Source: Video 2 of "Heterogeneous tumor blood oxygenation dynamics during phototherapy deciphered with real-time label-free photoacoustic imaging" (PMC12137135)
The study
The authors attach light-delivery fibers to an ultrasound/photoacoustic transducer to follow blood oxygen saturation (StO2) during photodynamic therapy (PDT) of subcutaneous FaDu (human head and neck cancer) tumors in nude mice. Liposomal benzoporphyrin derivative, a light-activated drug, is injected 90 min before 690 nm light.

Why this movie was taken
One high-fluence-rate mouse was lit unevenly: 150 mW/cm2 from the left fiber, 50 from the right, and 100 from each of the two fibers facing the imaging plane. Top panel: grayscale ultrasound cross-section. Bottom: StO2 map of the same plane, blue 0% to red 100%; black means no hemoglobin signal above threshold. Magenta outlines the left tumor half, cyan the right. Labels give treatment stage; the clock runs from 00:00 to 28:50 minutes. Planned timing: about 5 min baseline, 15 min light, then 5–10 min after; about 4 s per image. An StO2 graph is said to accompany the movie.

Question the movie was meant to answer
How does StO2 change over time and across the two tumor halves before, during and after uneven illumination?

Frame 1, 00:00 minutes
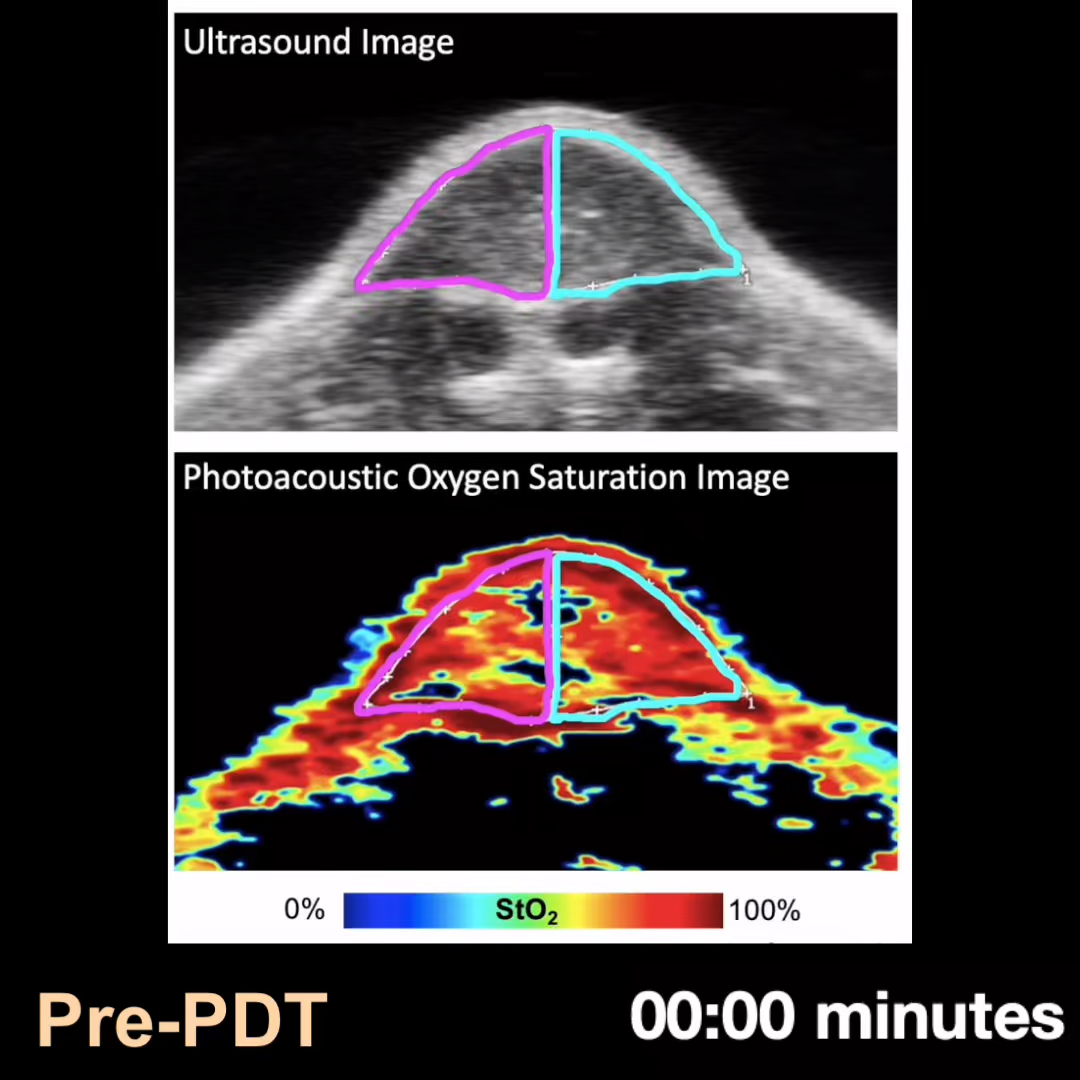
A human FaDu carcinoma sits as a dome beneath the mouse's skin, fed by host vessels that the graft has recruited. Its red cells carry the signal: oxy- and deoxyhemoglobin absorb light differently, so StO2 reports the balance between oxygen delivered by flow and oxygen removed by tissue, not the oxygen pressure at each cancer cell. The benzoporphyrin drug, given 90 minutes before light, is probably split between the vessels and the tumor tissue. Light will make it convert molecular oxygen into reactive species, chiefly singlet oxygen. That chemistry uses up oxygen and can injure endothelium, constricting or clogging vessels, so StO2 could fall through consumption, lost supply or both. The uneven light asks whether the left half, nearer the strongest fiber, responds differently from the right.

Before light, the tumor is well perfused and oxygenated: most pixels in both halves read high, especially along the rim and base, where host vessels probably enter. Intermediate patches run through the interior, and small signal-free pockets lie near the midline and the left base. These could be poorly vascularized tissue, but ultrasound shows no obvious cavity there. The blank tissue beneath the tumor more likely reflects weakened light at depth than absent blood.

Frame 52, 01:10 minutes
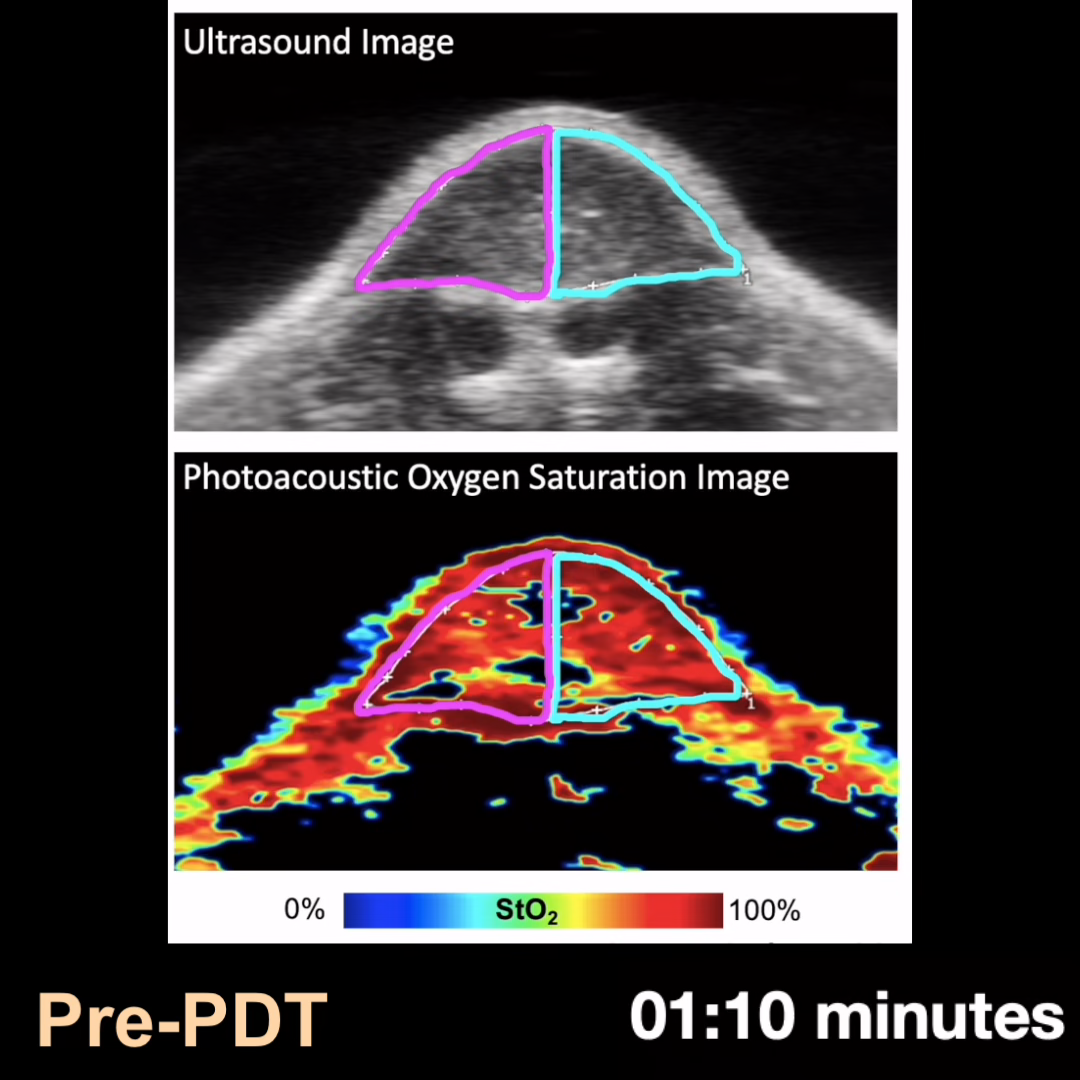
The tumor's blood becomes more oxygenated before any treatment light arrives. Intermediate patches inside both halves give way to high StO2, quickest in the first 20 seconds or so and more slowly afterward, a gain of about five points in each half by 01:10. Both flanks and the skin over the dome edge the same way, which points to a shared cause in the host rather than something the cancer cells are doing; the thin outer skin on the right instead drifts down, where weak signal makes StO2 less certain. Probably the anesthetized mouse's arterial oxygenation or blood flow is still settling, perhaps because of its breathing gas; drift in the imaging laser could mimic this. With delivery and consumption both contributing, StO2 alone cannot say whether flow rose or tissue uptake fell.

The signal-free pockets keep their places at the midline and left base but grow in the same early seconds, so they are real features whose size depends on how much hemoglobin clears the threshold, not proof of vessel-free tissue. A baseline that is itself rising matters: a later fall should be judged against the settled level, not the first image.

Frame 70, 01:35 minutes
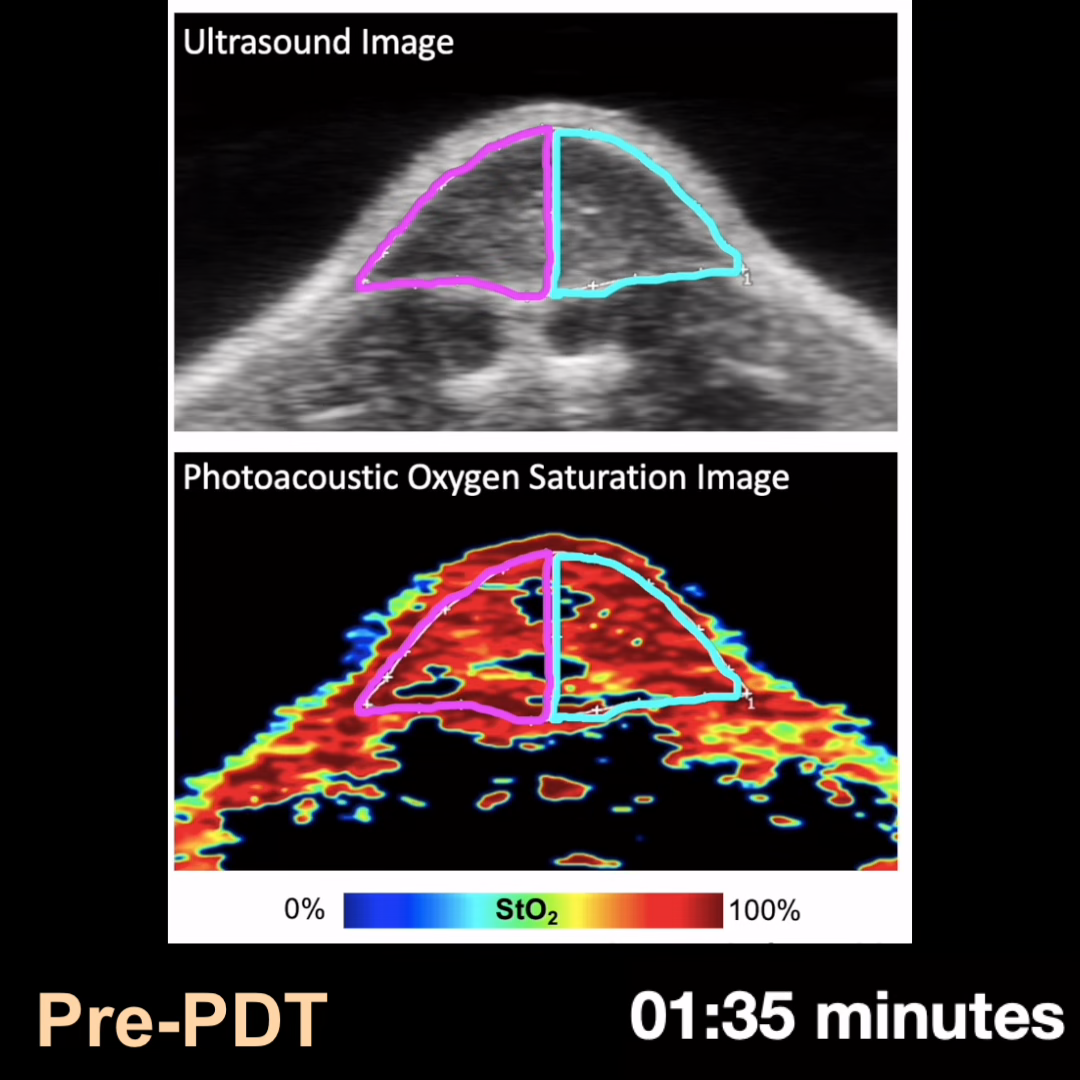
The tumor's blood drifts further toward higher saturation without treatment light. Both halves gain a few points, and the gain quickens rather than slows after about 01:10, with patches in the right half moving from high to near the top of the scale, while an intermediate band persists around the lower midline pocket. The two halves remain broadly alike, as expected before uneven light. Both flanks also tend upward, which favors a systemic cause such as settling anesthesia or breathing-gas effects.

The last 10 seconds or so add a second possibility. The skin over the dome begins to creep upward, the left-base pocket shrinks and reopens from image to image, the midline pockets change outline, and the hemoglobin patch deep beneath the tumor enlarges. The mouse has probably begun to move, so the quicker rise could partly reflect a changing light path or slice rather than better-oxygenated blood. Sudden reperfusion of the pockets is less likely. This qualifies my earlier note: the pockets are recognizable only while the plane holds, and may be small, uneven regions of weak hemoglobin signal.

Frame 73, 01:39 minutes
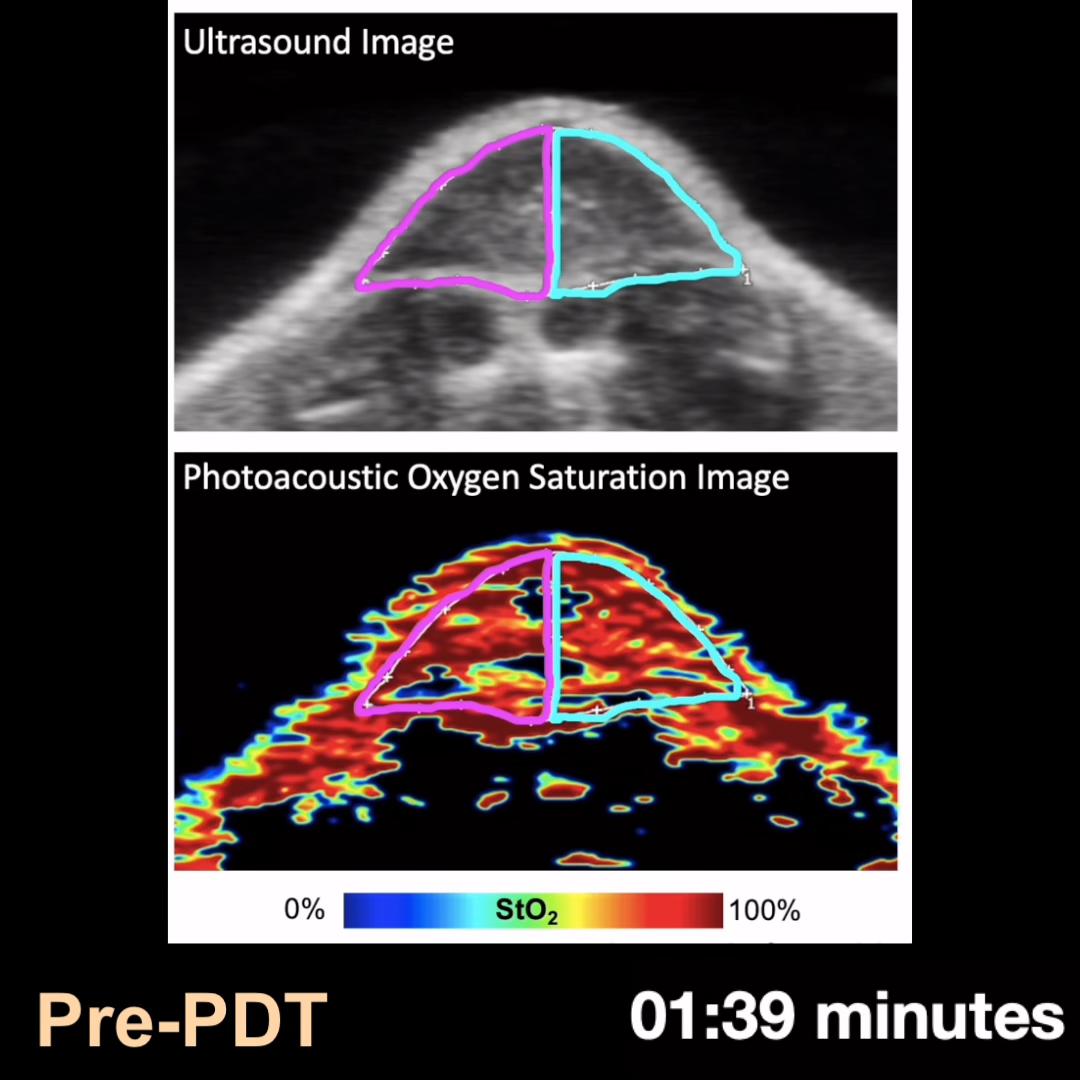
The mouse's body moves beneath the transducer, and the tumor's blood probably does not change oxygenation much in these four seconds. On ultrasound the skin over the dome rises and broadens while the deep echoes blur. It had already been creeping upward over the previous images, so this is slower than a single breath, which in an anesthetized mouse usually passes within about a second; a shift in posture, muscle tone or probe contact fits better. The StO2 pattern also breaks up: near-maximal patches in both halves now sit beside new intermediate ones, a low streak appears near the right base, and the skin margin turns ragged with low values. Real desaturation from a breathing pause should lower tumor and flank together, yet the right flank reads higher. Because StO2 compares wavelengths taken in succession, movement between them can create false highs and lows, especially at edges.

The large midline pockets and deep patches remain recognizable, but the fine echo texture inside the tumor changes, so a slightly different slice may now be in view. No treatment light is on, so this disturbance cannot be photodynamic oxygen consumption.

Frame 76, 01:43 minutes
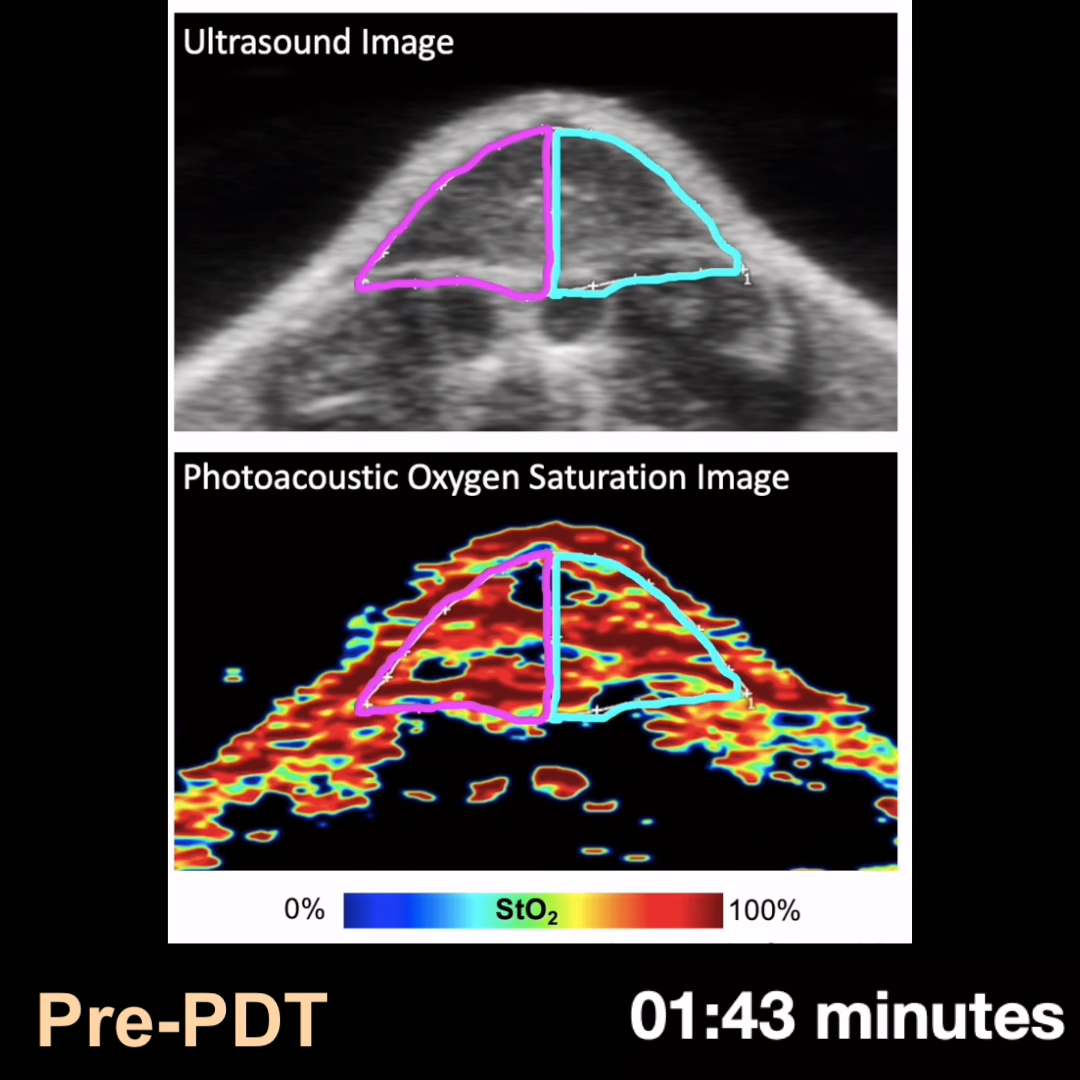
The mouse's body is still displaced upward beneath the transducer, and the blood probably has not changed its oxygen balance. On ultrasound the skin and the bright tissue layer at the tumor base both sit higher and look sharper, while the outlines stay fixed. The right half's outline therefore now takes in some tissue from beneath the tumor, which probably explains the new signal-free gap at its base better than vessels closing within four seconds.

StO2 changes in opposite directions in neighboring tissue: the skin over the dome, ragged and low a moment ago, reads near maximal, while the deeper right flank, high a moment ago, breaks into intermediate and low patches. Such a quick reversal supports motion between wavelengths over real desaturation or reoxygenation. Both tumor halves still read mostly high. The upper midline pocket and deep hemoglobin patches remain recognizable, so the plane is probably similar, though a small slice change is possible.

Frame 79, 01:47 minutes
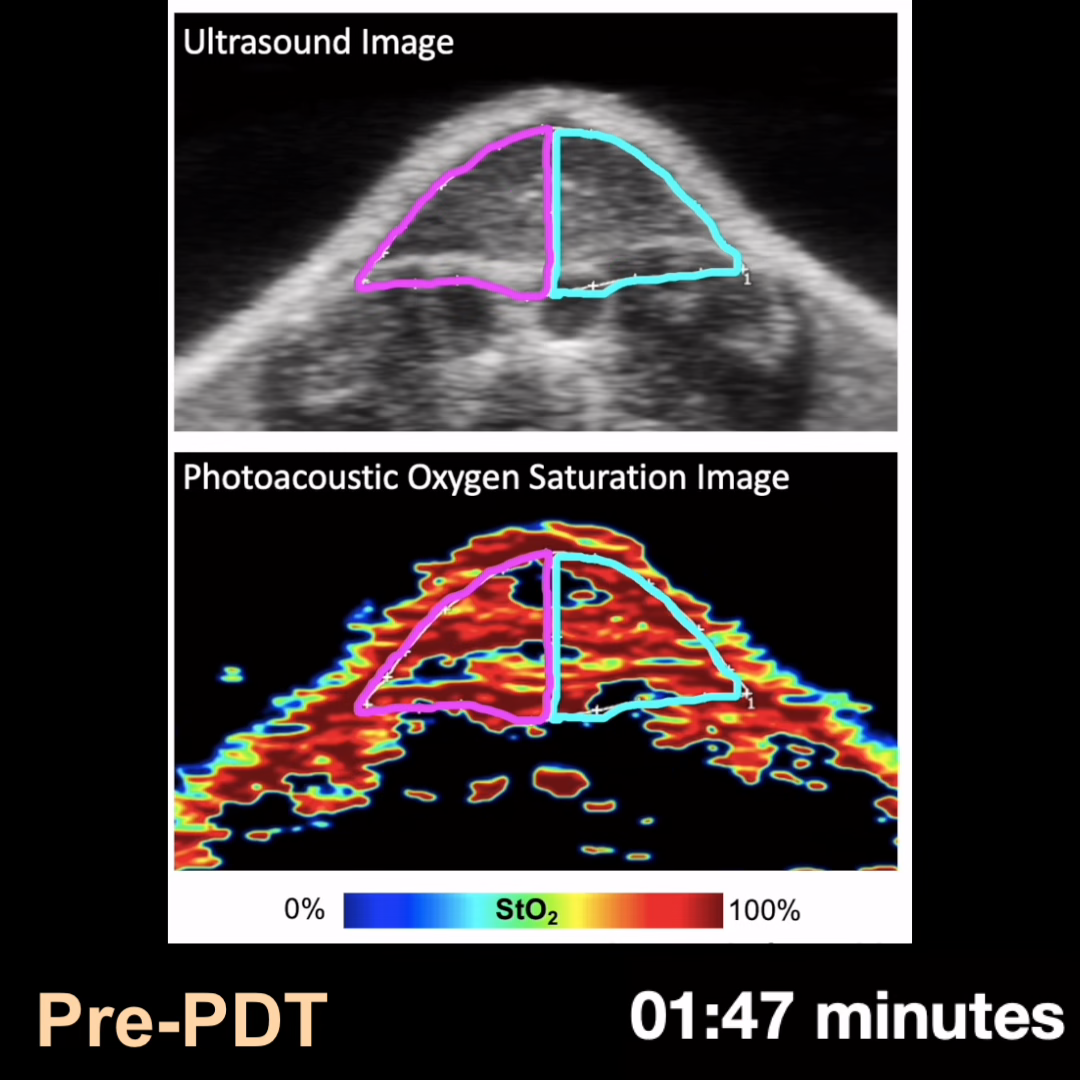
The mouse's body is still rising slowly beneath the transducer, and the tumor's blood remains highly saturated in both halves. On ultrasound the skin and the bright layer at the tumor base sit higher than in the last image, and the deep echoes are smeared again. A rise continuing over several images again fits a shift in posture, muscle tone or probe contact, with breathing on top.

The tissue again changes in opposite directions. Deeper flank tissue returns to higher StO2, while the outer skin along the right flank becomes ragged and intermediate to low. Neighboring tissues sharing one arterial supply are unlikely to diverge and reverse this fast, so motion remains the likelier cause. The outlines stay fixed while the tumor moves up through them, so the midline pockets climb within each half and the right-base gap enlarges; neither needs any change in the vessels.

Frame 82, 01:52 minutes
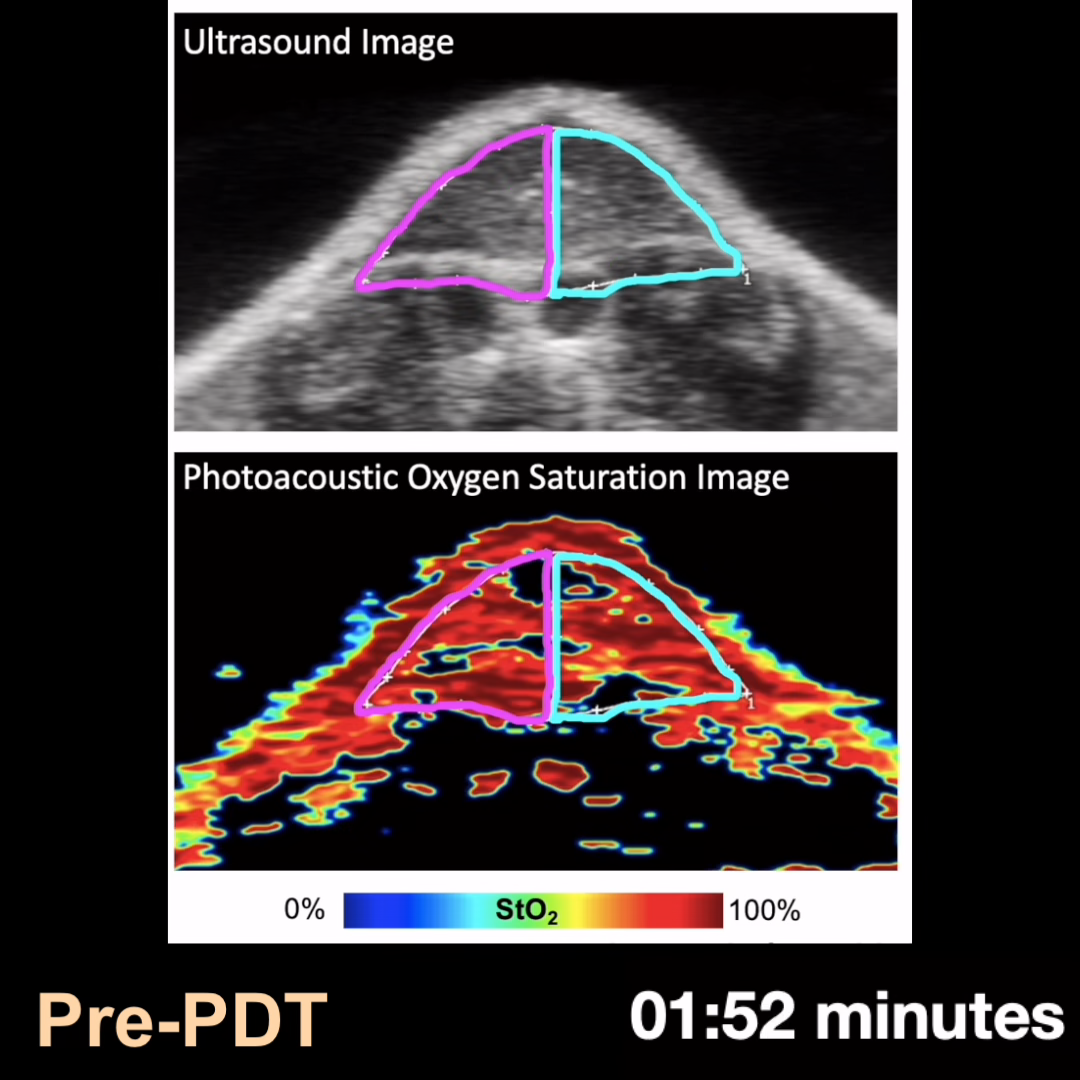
The tumor's blood remains highly saturated in both halves, and the mouse is probably lying more quietly in its raised position. The skin and the bright layer at the tumor base hardly move on ultrasound, and the deep echoes look less smeared. At the same time, the intermediate streaks across the lower midline largely give way to high StO2, and the skin over the dome reads more evenly near maximal. Real reoxygenation within five seconds is possible, but less motion between wavelengths explains both changes more simply.

Not everything evens out: the right flank's outer skin still reads intermediate, and the deeper left flank loses signal in places, leaving a separate intermediate patch. That is probably weak hemoglobin signal crossing the display threshold rather than vessels closing. The midline pockets, right-base gap and deep patches persist, so this raised posture, with both halves similarly high, may become the working baseline.

